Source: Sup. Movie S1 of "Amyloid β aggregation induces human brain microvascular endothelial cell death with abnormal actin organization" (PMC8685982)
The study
The authors add amyloid β (Aβ) to cultured human primary brain microvascular endothelial cells (hBMECs) and use quantum dot nanoprobes to follow the Aβ and the cells together in real time. The background is cerebral amyloid angiopathy, in which Aβ is deposited in brain vessel walls.

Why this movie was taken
It is the basic time-lapse at the highest Aβ dose described for the movies, 20 µM Aβ42 with 30 nM quantum-dot-labelled Aβ (QDAβ). An untreated control is a separate movie. Left: grey image, apparently transmitted light. Right: red fluorescence of QDAβ, which reports where the Aβ is; the panels appear to show the same field. Arrowheads labelled Fig. 1 and Fig. S1A–C mark cells shown as stills in the paper. Inverted microscope, 20× objective, 37 °C, one image per 10 min; the printed clock runs from 00:00 to 24:00 (read as h:min). Scale bar 100 µm.

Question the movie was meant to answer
How do the Aβ signal and the shape, movement and condition of the cells change, if at all, over a day of incubation, and when?

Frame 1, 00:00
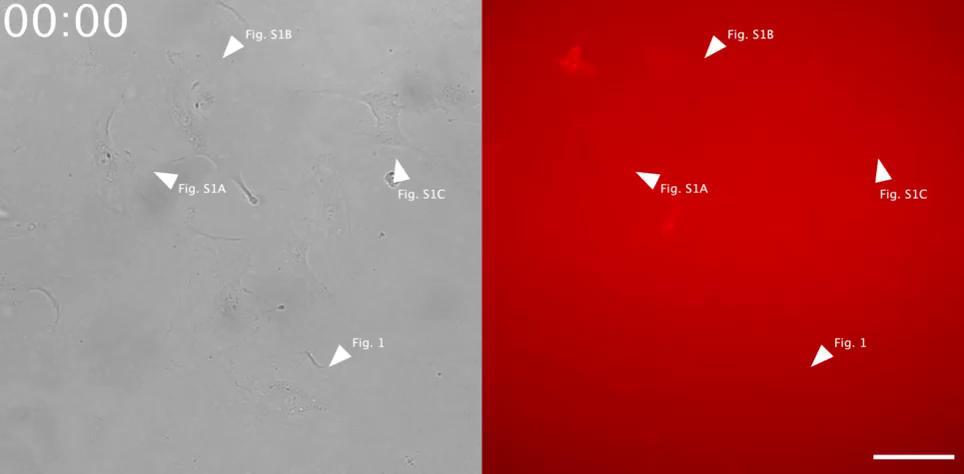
Human brain microvascular endothelial cells line the brain's smallest vessels, where tight junctions seal them into the blood–brain barrier and receptors such as LRP1 and RAGE bind and transport Aβ. Here they are not a sealed barrier: they lie sparsely on the dish, with free edges that actin can push forward and adhesions that can let go. Most are spread so thin that transmitted light reveals little more than granular cell centres and curved margins, probably lamellipodia. One cell near the S1A mark is drawn into a narrow process, perhaps a trailing tail, and a compact, rounded body sits beside S1C, so not every cell is equally spread at the start.

Aβ42 is known to nucleate from soluble peptide and then grow into oligomers and fibrils; QDAβ joins these assemblies, so local brightening would report Aβ accumulating. For now the QDAβ signal is diffuse, as expected if most peptide is still dispersed in the medium, and it does not outline the cells; the gradual shading is probably uneven illumination. Two faint patches could be early clumps, cell-bound Aβ or fluorescent debris. The experiment asks whether Aβ then gathers on cells or the bare substrate, and whether cell spreading, movement or survival changes with it.

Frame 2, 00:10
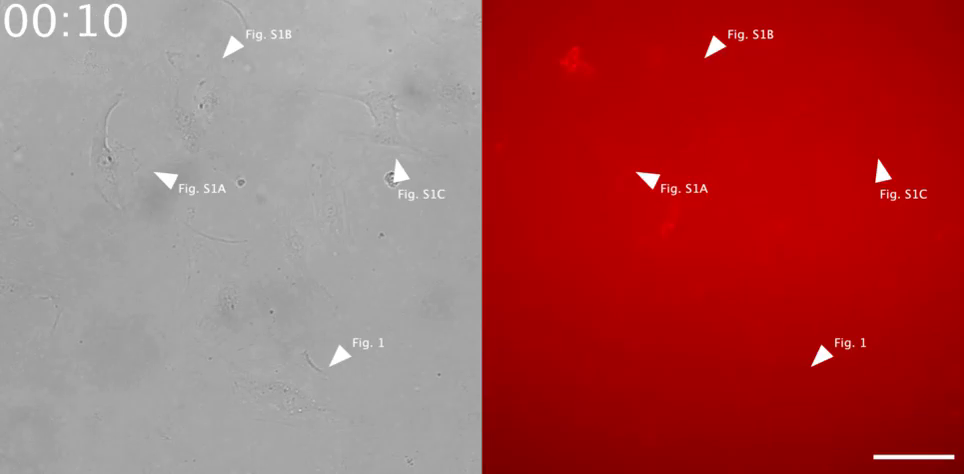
The endothelial cells are still remodelling their edges and attachments, with no clear Aβ build-up yet. The most abrupt change is beside S1A: the narrow process and the curved margin leading to it are gone, leaving a small, rounded body about 10 µm across. Adhesions there probably released and actomyosin tension pulled the process in, though a fragment left behind or a cell rounding up would look similar. That makes the earlier trailing-tail idea possible but unproven. The neighbouring cell left of S1A now shows a sharper, elongated outline, which could be contraction and thickening, or partly a focus change. Such shape changes are ordinary in sparse, motile endothelium, so one instance cannot be blamed on Aβ.

QDAβ remains diffuse and somewhat dimmer overall, which illumination or focus could explain as easily as Aβ loss from the medium. The two faint patches stay in place, so they are not free-floating; they may be settled clumps, cell-bound Aβ or debris.

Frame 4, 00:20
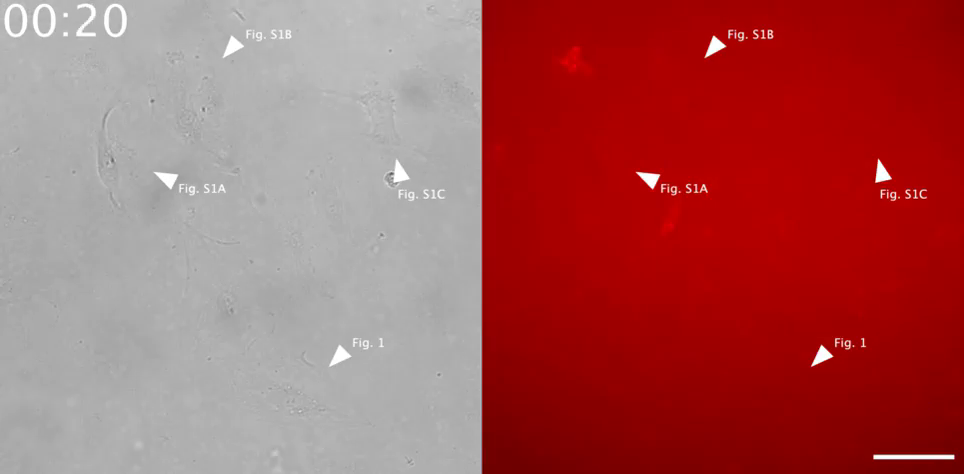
The endothelial cells keep reshaping their free edges, while Aβ still shows no clear build-up on them. The granular cell below S1B now ends in a thin process with a small dark tip, close to where the rounded body lay at 00:10. The end of the earlier club, the rounded body and this tip lie successively nearer the cell, about 27 µm and then 16 µm apart. A trailing tail being hauled in by actomyosin as its adhesions release would explain all three. That strengthens the retraction reading, although 10-minute gaps leave room for the body having floated off and the process being a separate extension.

The cell left of S1A has drawn into a slimmer, bowed spindle around its granular centre, consistent with tension along a concave edge held at both ends. Other margins, including the one at Fig. 1, look fainter; a focus change could explain this without any flattening. The rounded body at S1C stays put.

QDAβ remains diffuse and slightly dimmer. The patch below S1A stands out a little more, but within what focus and background could produce, so growth of an Aβ deposit is not established.

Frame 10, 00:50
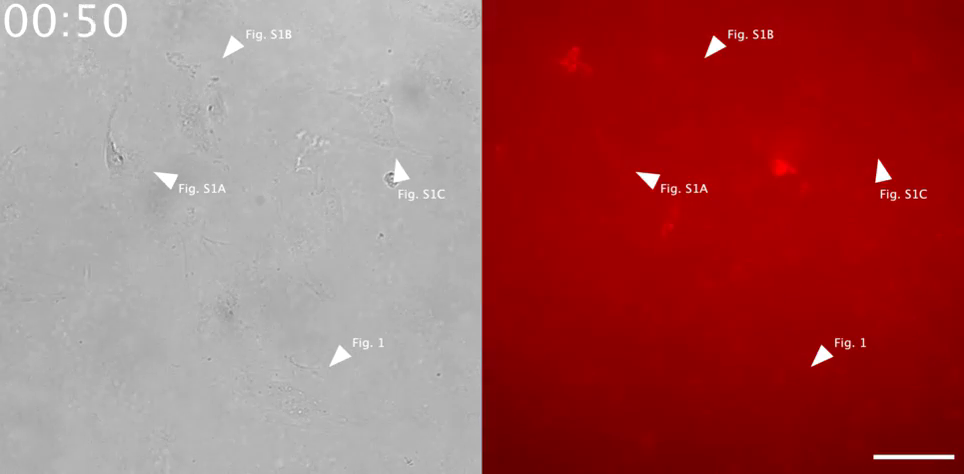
The first clear local Aβ accumulation arrives suddenly, left of S1C. By 00:30 a bright QDAβ patch and a smaller one beside it have appeared where coarse, clumpy material also turns up in transmitted light. Both stay put, and the larger patch tightens from a haze into a compact spot by 00:50. Aβ assembly from peptide on the spot would probably build more gradually, so I think a preformed clump settled from the medium and stuck; the sharpening could be the clump coming to rest, added Aβ or simply better focus. A thin, elongated cell lies just beyond the clump, but no cell outline is clear directly beneath it, so binding to a cell is unproven. The older patches barely change, and the wider signal remains diffuse.

The cell left of S1A, meanwhile, loses its lower process and gathers into a compact body with one thin upper process, consistent with adhesions releasing at one end while actomyosin pulls inward. The process below the S1B cell draws in a little further and fades, as a retracting tail should. Neither cell carries a bright Aβ deposit, so these changes still look like ordinary motility.

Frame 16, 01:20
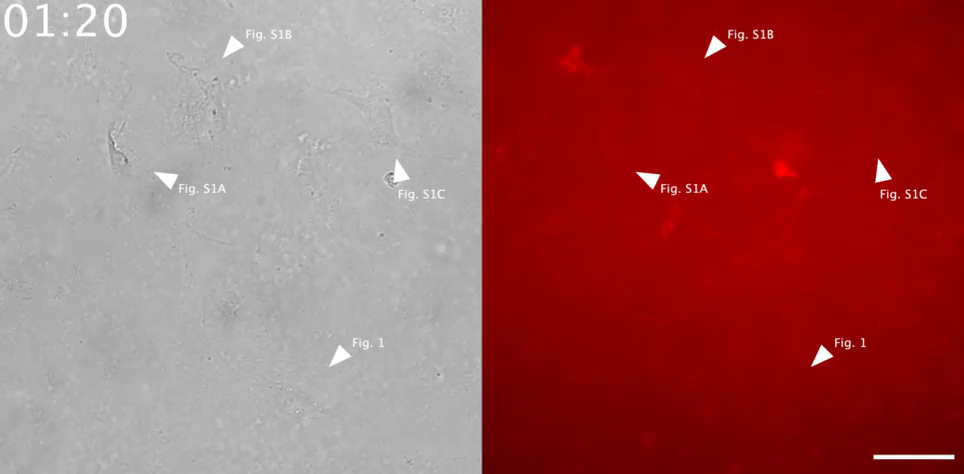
The medium and dish are becoming granular, perhaps the first field-wide sign of Aβ assembling. From about 01:00 fine grains build up across the transmitted-light view, between cells as well as over them. Small Aβ42 aggregates forming or settling would fit, but so would debris or a focus shift that reveals particles already there. QDAβ shows only weak, cloudy mottling and no matching puncta. That does not exclude aggregates, because unlabelled peptide outnumbers QDAβ by more than 600 to 1. The large deposit left of S1C holds its place with little further growth, as expected of a stuck clump, although the material there looks less crisp in transmitted light.

The cell left of S1A has drawn in its thin upper process, leaving a shorter, thicker body with a forked tip, probably through continued actomyosin contraction with part of the edge still anchored. A very faint QDAβ streak lies close to this cell, too weak to establish binding. The cell below S1B shows a clearer upper margin, through either edge remodelling or focus, so a general Aβ effect on cell shape is not yet evident.

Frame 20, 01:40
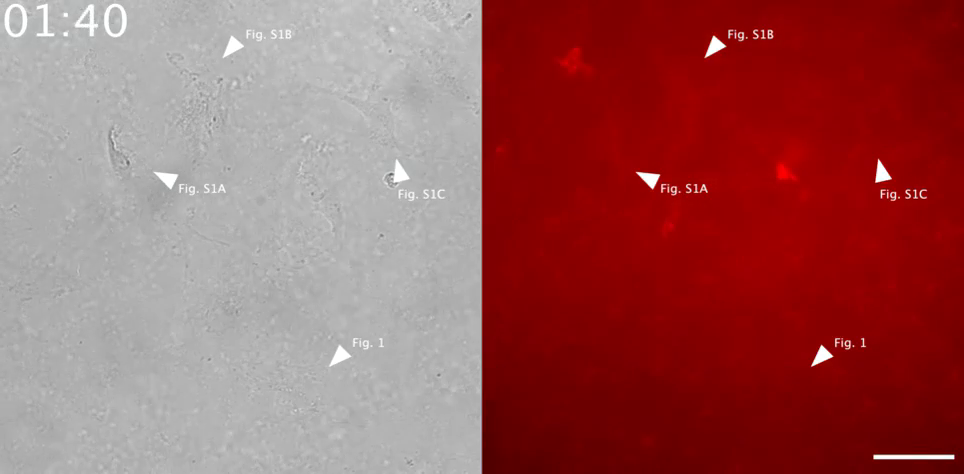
Aβ may be starting to gather on the endothelial cells themselves. Two very faint QDAβ clouds become discernible by 01:30 and persist, one near the contracted cell left of S1A and one roughly over the granular cell below S1B. Broad, hazy signal rather than puncta would fit peptide or small aggregates spreading over the cell surface, or early uptake. Receptor binding or uptake through LRP1 is plausible but untested here, and both clouds barely exceed the background. The bright deposits keep their places; the smaller one beside the large clump also gains slowly, so Aβ is being added at several separate sites.

A curved margin now runs down from the coarse material left of S1C and belongs to the thin cell beside it, so the large deposit probably landed on that cell's end or just beside it. The cell at S1C also shows a clearer margin, although focus contributes. The cell left of S1A loses its forked tip and becomes a smoother, compact body, probably through continued contraction, but it is too early to link this to Aβ. Fine grains persist across the field.

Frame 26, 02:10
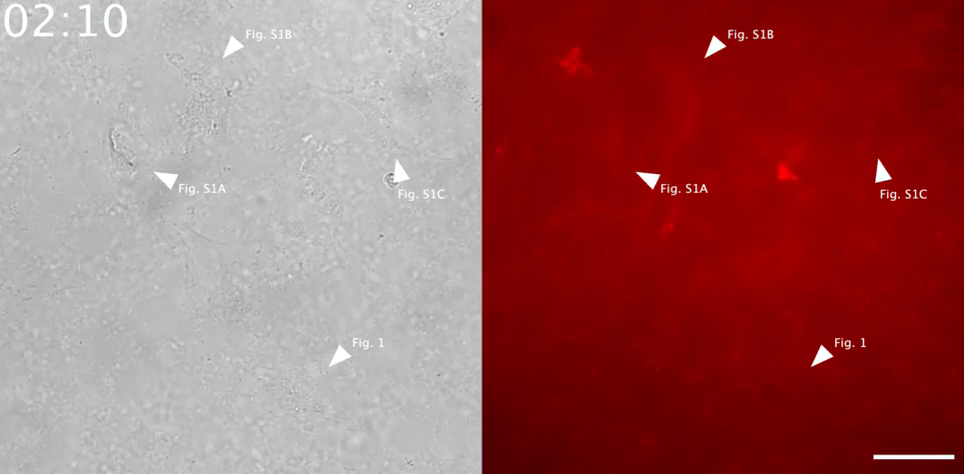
Aβ appears to be collecting a little more on the endothelial cell below S1B, where the vague QDAβ cloud has become a faint curved band over the granular cell body by 02:00 and is still there at 02:10. A similar broad cloud develops in the region of a thin cell between the large deposit and Fig. 1. Signal that follows cell bodies supports surface binding or early uptake better than random settling, though widefield imaging cannot tell these apart and the clouds are only slightly above background. Elsewhere QDAβ is becoming finely mottled, and the grains persist over cells and bare dish alike. Small aggregates settling everywhere would fit, as would a slight focus shift. The deposits left of S1C stay in place, the smaller one still brightening slowly.

The cell left of S1A reverses its earlier contraction: its dark, narrow body opens by 02:00 into a broader, paler outline, probably as it flattens and spreads again. That argues against steady Aβ-driven rounding so far. The margin at S1C fades by 02:10, through thinning or focus, while the rounded body beside it stays put.

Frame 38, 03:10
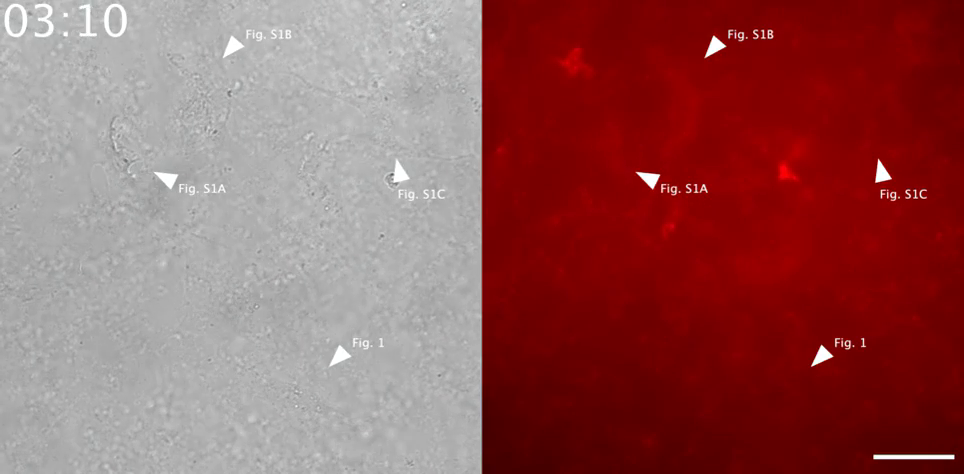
Aβ keeps adding slowly to places where it already sits, with no sudden new deposit. The QDAβ band over the cell below S1B keeps its curved shape and brightens modestly against its surroundings. The fainter cloud at the cell left of S1A gains more in proportion, so a second cell now carries a recognisable pool. The smaller deposit left of S1C also grows by about half. Local growth while the diffuse signal falls is not what a general change in lamp or exposure would give, so continued binding or growth of aggregates is likely. Below S1A, a faint, uneven QDAβ strand running left from the older patch becomes easier to see from about 02:40 and persists. Aβ caught along a thin cell margin would fit, but so would aggregates stuck to the dish, since no matching cell edge is clear.

The cell left of S1A stays open and broad, without rounding again; its left edge remains a firm arc while its right side grows harder to trace, through thinning or the increasing grain. The coarse material left of S1C also fades into that grain, although its QDAβ deposit remains. No cell shows clear blebbing or detachment, so Aβ contact has not yet visibly harmed them.

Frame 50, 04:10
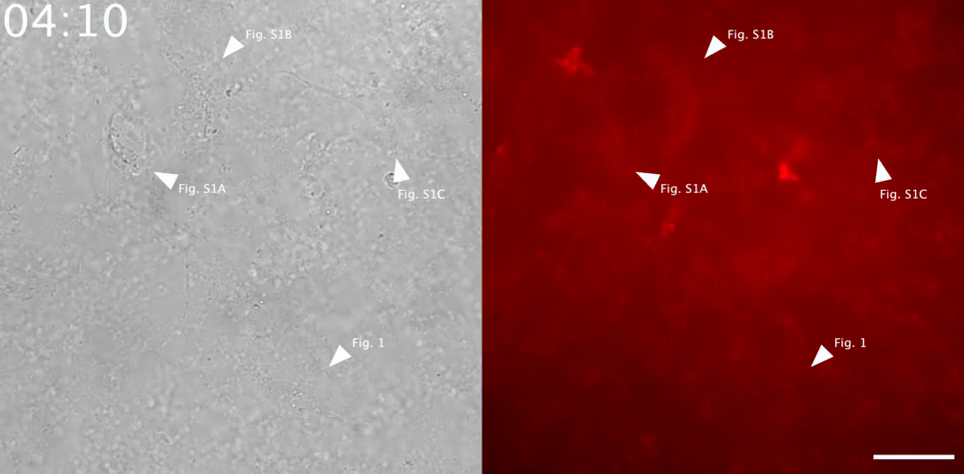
The endothelial cell left of S1A stays spread and attached four hours into Aβ exposure, and now carries a clear Aβ pool. Its firm left arc persists, and by 03:40 a right margin closes it into a smooth oval around a granular interior. The margin could be thickening as actomyosin tension rounds up a previously thin lamella, though a small focus change could also reveal an edge already there. A hazy QDAβ patch lies largely within this oval, so Aβ is on, in or under the cell. The cell shows no blebs, so this is remodelling rather than evident injury. The granular body below S1B looks somewhat narrower, but grain hides its borders.

Aβ accumulation continues at a slower pace. The band at the S1B cell, the patch at S1A and the smaller deposit left of S1C each brighten a little against a diffuse background that is still falling. Below S1A, the faint strand now reads more as separate weak patches, which favours scattered aggregates over Aβ tracing a continuous cell margin. Neither the fluorescence nor cell shape yet shows a turning point.

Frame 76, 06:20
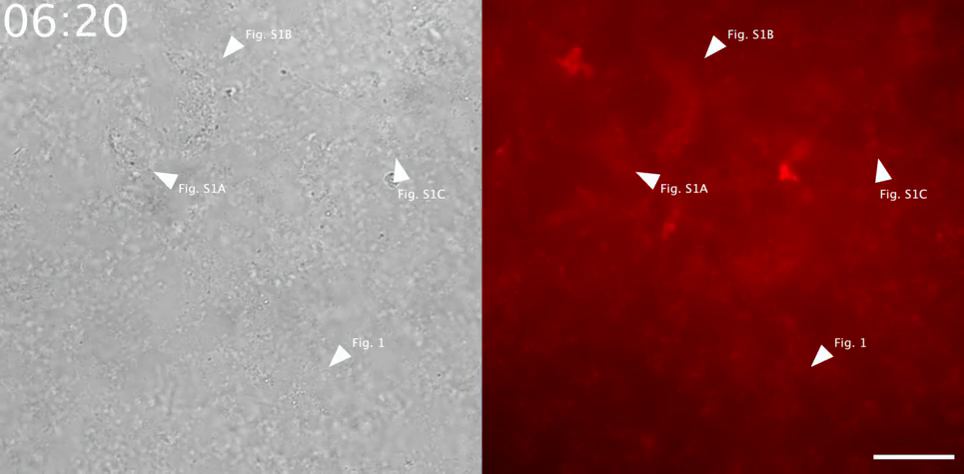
Aβ is now gathering on the endothelial cell below S1B slowly, as grains rather than as an even film. By about 05:00 the lower end of its QDAβ band turns speckled and slightly brighter, and the speckle persists to 06:20. In transmitted light the cell's granular body bows along the same curve, so a cell-associated pool is now better supported. Small aggregates sticking to the membrane would fit, as would peptide concentrated in endosomes and lysosomes around the nucleus, but widefield imaging cannot separate surface from interior. Fine QDAβ mottling also strengthens off this cell, below S1A, so general settling continues; slightly sharper focus may add to both. In transmitted light the grains now hold nearly the same positions from one half hour to the next, as expected of settled, stuck aggregates.

The cell left of S1A loses its closed oval: its right margin fades by about 05:10, leaving the left arc and granular interior. Renewed flattening is likely, though grain or focus could hide the edge. Neither cell visibly blebs or detaches, so Aβ gain precedes any evident injury here.

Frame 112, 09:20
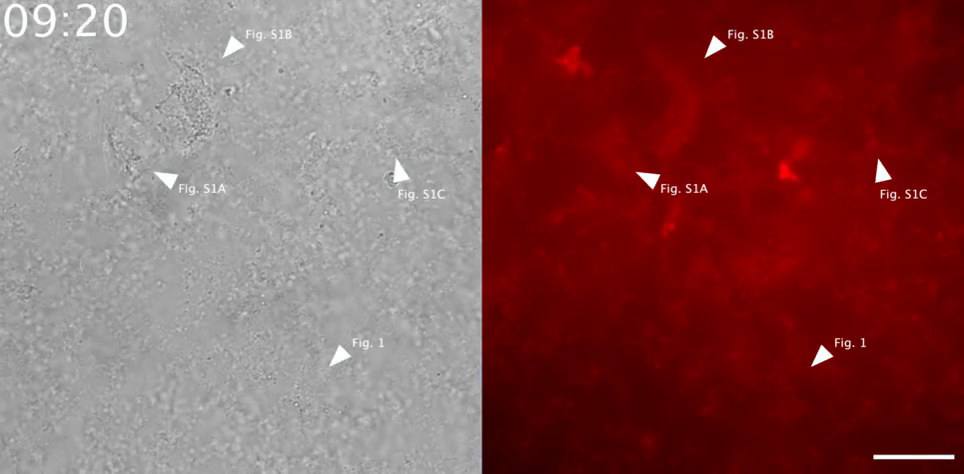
The endothelial cell below S1B, the one carrying the curved QDAβ band, abruptly becomes more prominent at the end of this interval. It stays faint and grain-obscured through 09:10, but by 09:20 its granular body is dark and sharply bordered, with a pointed tip reaching out on the left, away from the band. The lamella there has probably begun to pull in, leaving a retraction fibre still attached; contraction that gathers and thickens the cytoplasm would also sharpen its border. A focus shift is an unlikely explanation, because neighbouring grains do not sharpen. The body remains broad and attached, without clear blebs, so this could be early Aβ-induced stress or another reversible contraction.

Aβ itself shows no matching jump: the band keeps its curve along the cell's right side and is only slightly brighter than at 06:20, in line with its slow earlier gain. If Aβ provoked the contraction, slow accumulation or unlabelled aggregates are likelier triggers than a sudden new load. The cell left of S1A regains a curved right margin around 07:00–07:50, which then shrinks to a short hook, consistent with continuing edge remodelling.

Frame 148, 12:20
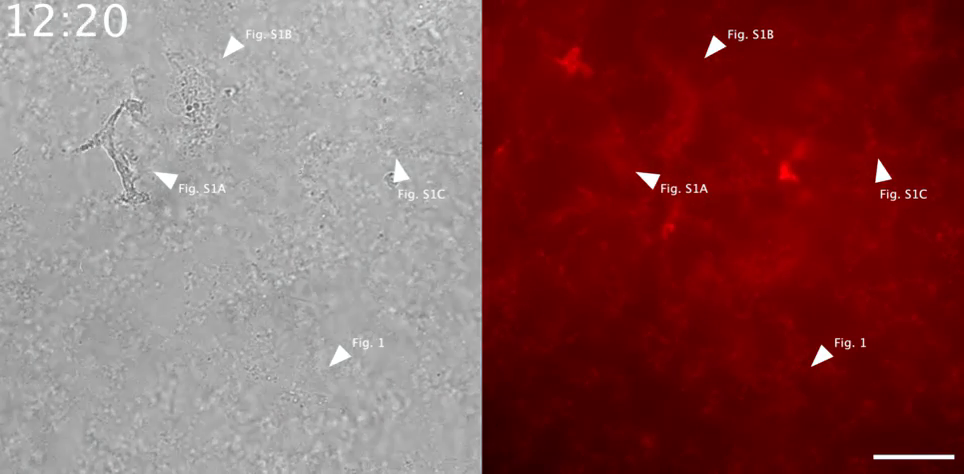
The endothelial cell left of S1A collapses between 11:50 and 12:10, in the most drastic shape change so far. Its broad, nearly transparent body becomes a sharply outlined, branched strand over 100 µm long, with thickened ends and a side arm. Thin lamella has probably pulled back onto a few remaining adhesions under actomyosin tension. Neighbouring grains do not sharpen, so focus alone cannot explain it. The cell recovered from its earlier contraction, so lasting injury is unproven.

The cell below S1B contracts first: by 09:30 its left margin has withdrawn onto the side that carries the QDAβ band, and it stays compact and sharp until 12:10. By 12:20 that border is gone. Dark, round bodies stand out in the granular remnant, and a nearly transparent bubble about 25–30 µm across bulges from its left side. A membrane bleb ballooning as the cell fails would fit, so lysis is likelier than respreading.

QDAβ keeps rising slowly at S1B but makes no jump at either event. The patch at S1A stays where it was as the strand forms along its left edge, so at least some of that Aβ is probably stuck to the dish. Two cells changing hours apart fits a delayed Aβ effect, but this movie alone cannot exclude culture stress.

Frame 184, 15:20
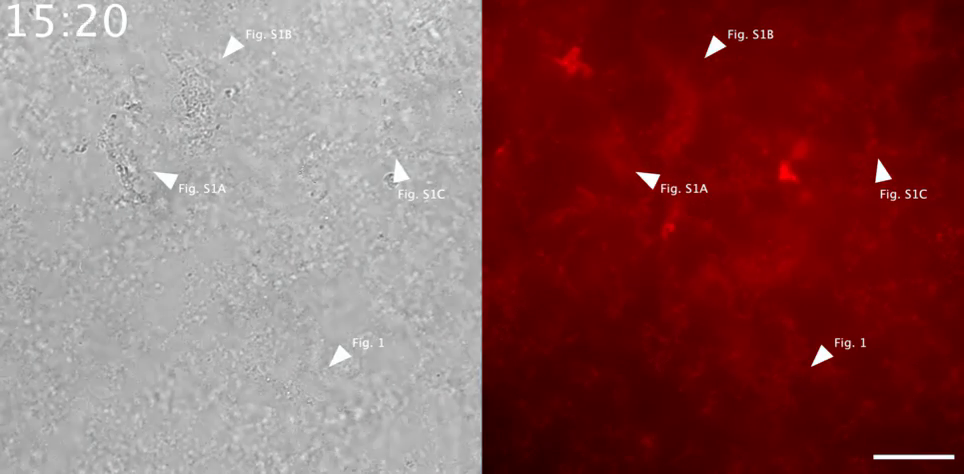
The endothelial cell left of S1A probably dies here, in two steps. Its thin arms first bead and break: by 12:40–12:50 the upper end is a separate swollen knob, and by 13:20 the arms look fully pinched off, as if their cytoskeleton had failed. Between 13:40 and 13:50 the main body then abruptly loses its sharp outline, while the upper knob keeps its own until about 14:20. That lag fits separate membrane compartments rupturing in turn, each leaking cytoplasm and so losing optical contrast; focus would affect both together. A granular remnant stays in the same footprint without new lamella, which argues against respreading.

The S1B cell likewise remains a granular patch, and the faint bubble at its side is seen again up to 15:20. The S1A cell has now followed the same course, from contraction to lost outline, about two hours behind it.

QDAβ at S1A shows no jump as the cell fails, and the remnant gains no bright coat. At Fig. 1, by contrast, the QDAβ patch becomes denser and starts to narrow by the end of the interval. A still-living cell there may be drawing attached Aβ together, although new binding could add to it. Delayed Aβ toxicity fits the deaths, but no dye confirms death, let alone its cause.

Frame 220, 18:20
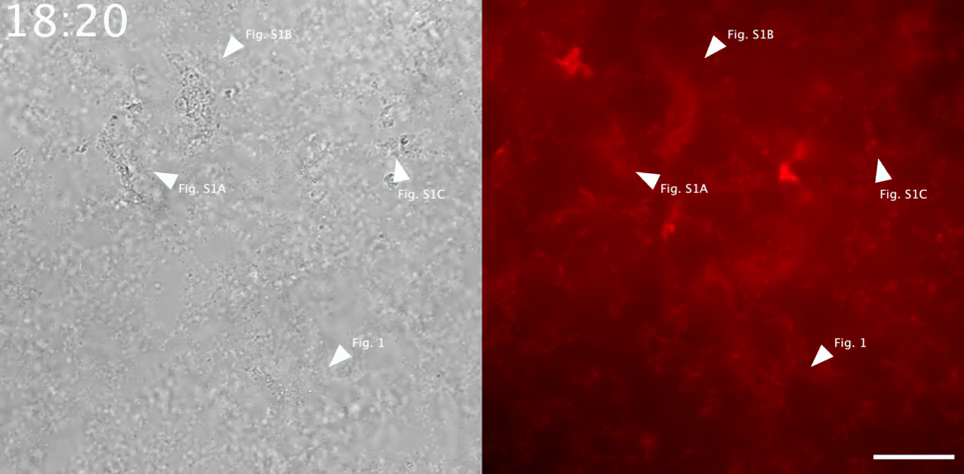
A third endothelial cell, at S1C, now collapses and probably dies, which makes the earlier deaths harder to dismiss as isolated cases. It is almost transparent until 16:20, with only a thin margin to its right. By 16:40 that margin has drawn in and the cell is becoming a dark, ragged strand about 70 µm long, as if actomyosin had pulled its lamella onto a few adhesions; a row of small beads left on its right by 17:10 is probably a broken retraction fibre. The strand thickens, and by 17:40 has separated into an upper cluster and a rounded lower body. The upper part loses its outline by 17:50 and the lower by 18:10, consistent with compartments rupturing in turn. Contraction to remnant takes about an hour and a half.

The S1A and S1B remnants stay fixed without respreading, which supports death there. Collapse spread over hours, cell by cell, suggests each cell reaches its own limit rather than sharing one sudden insult.

QDAβ near S1C remains a faint streak with no jump at collapse. At Fig. 1 the QDAβ patch narrows and shifts about 10 µm by 17:00 along with the granular cell centre, so Aβ there seems mechanically coupled to a cell that still moves. Delayed Aβ toxicity fits but needs the untreated control.

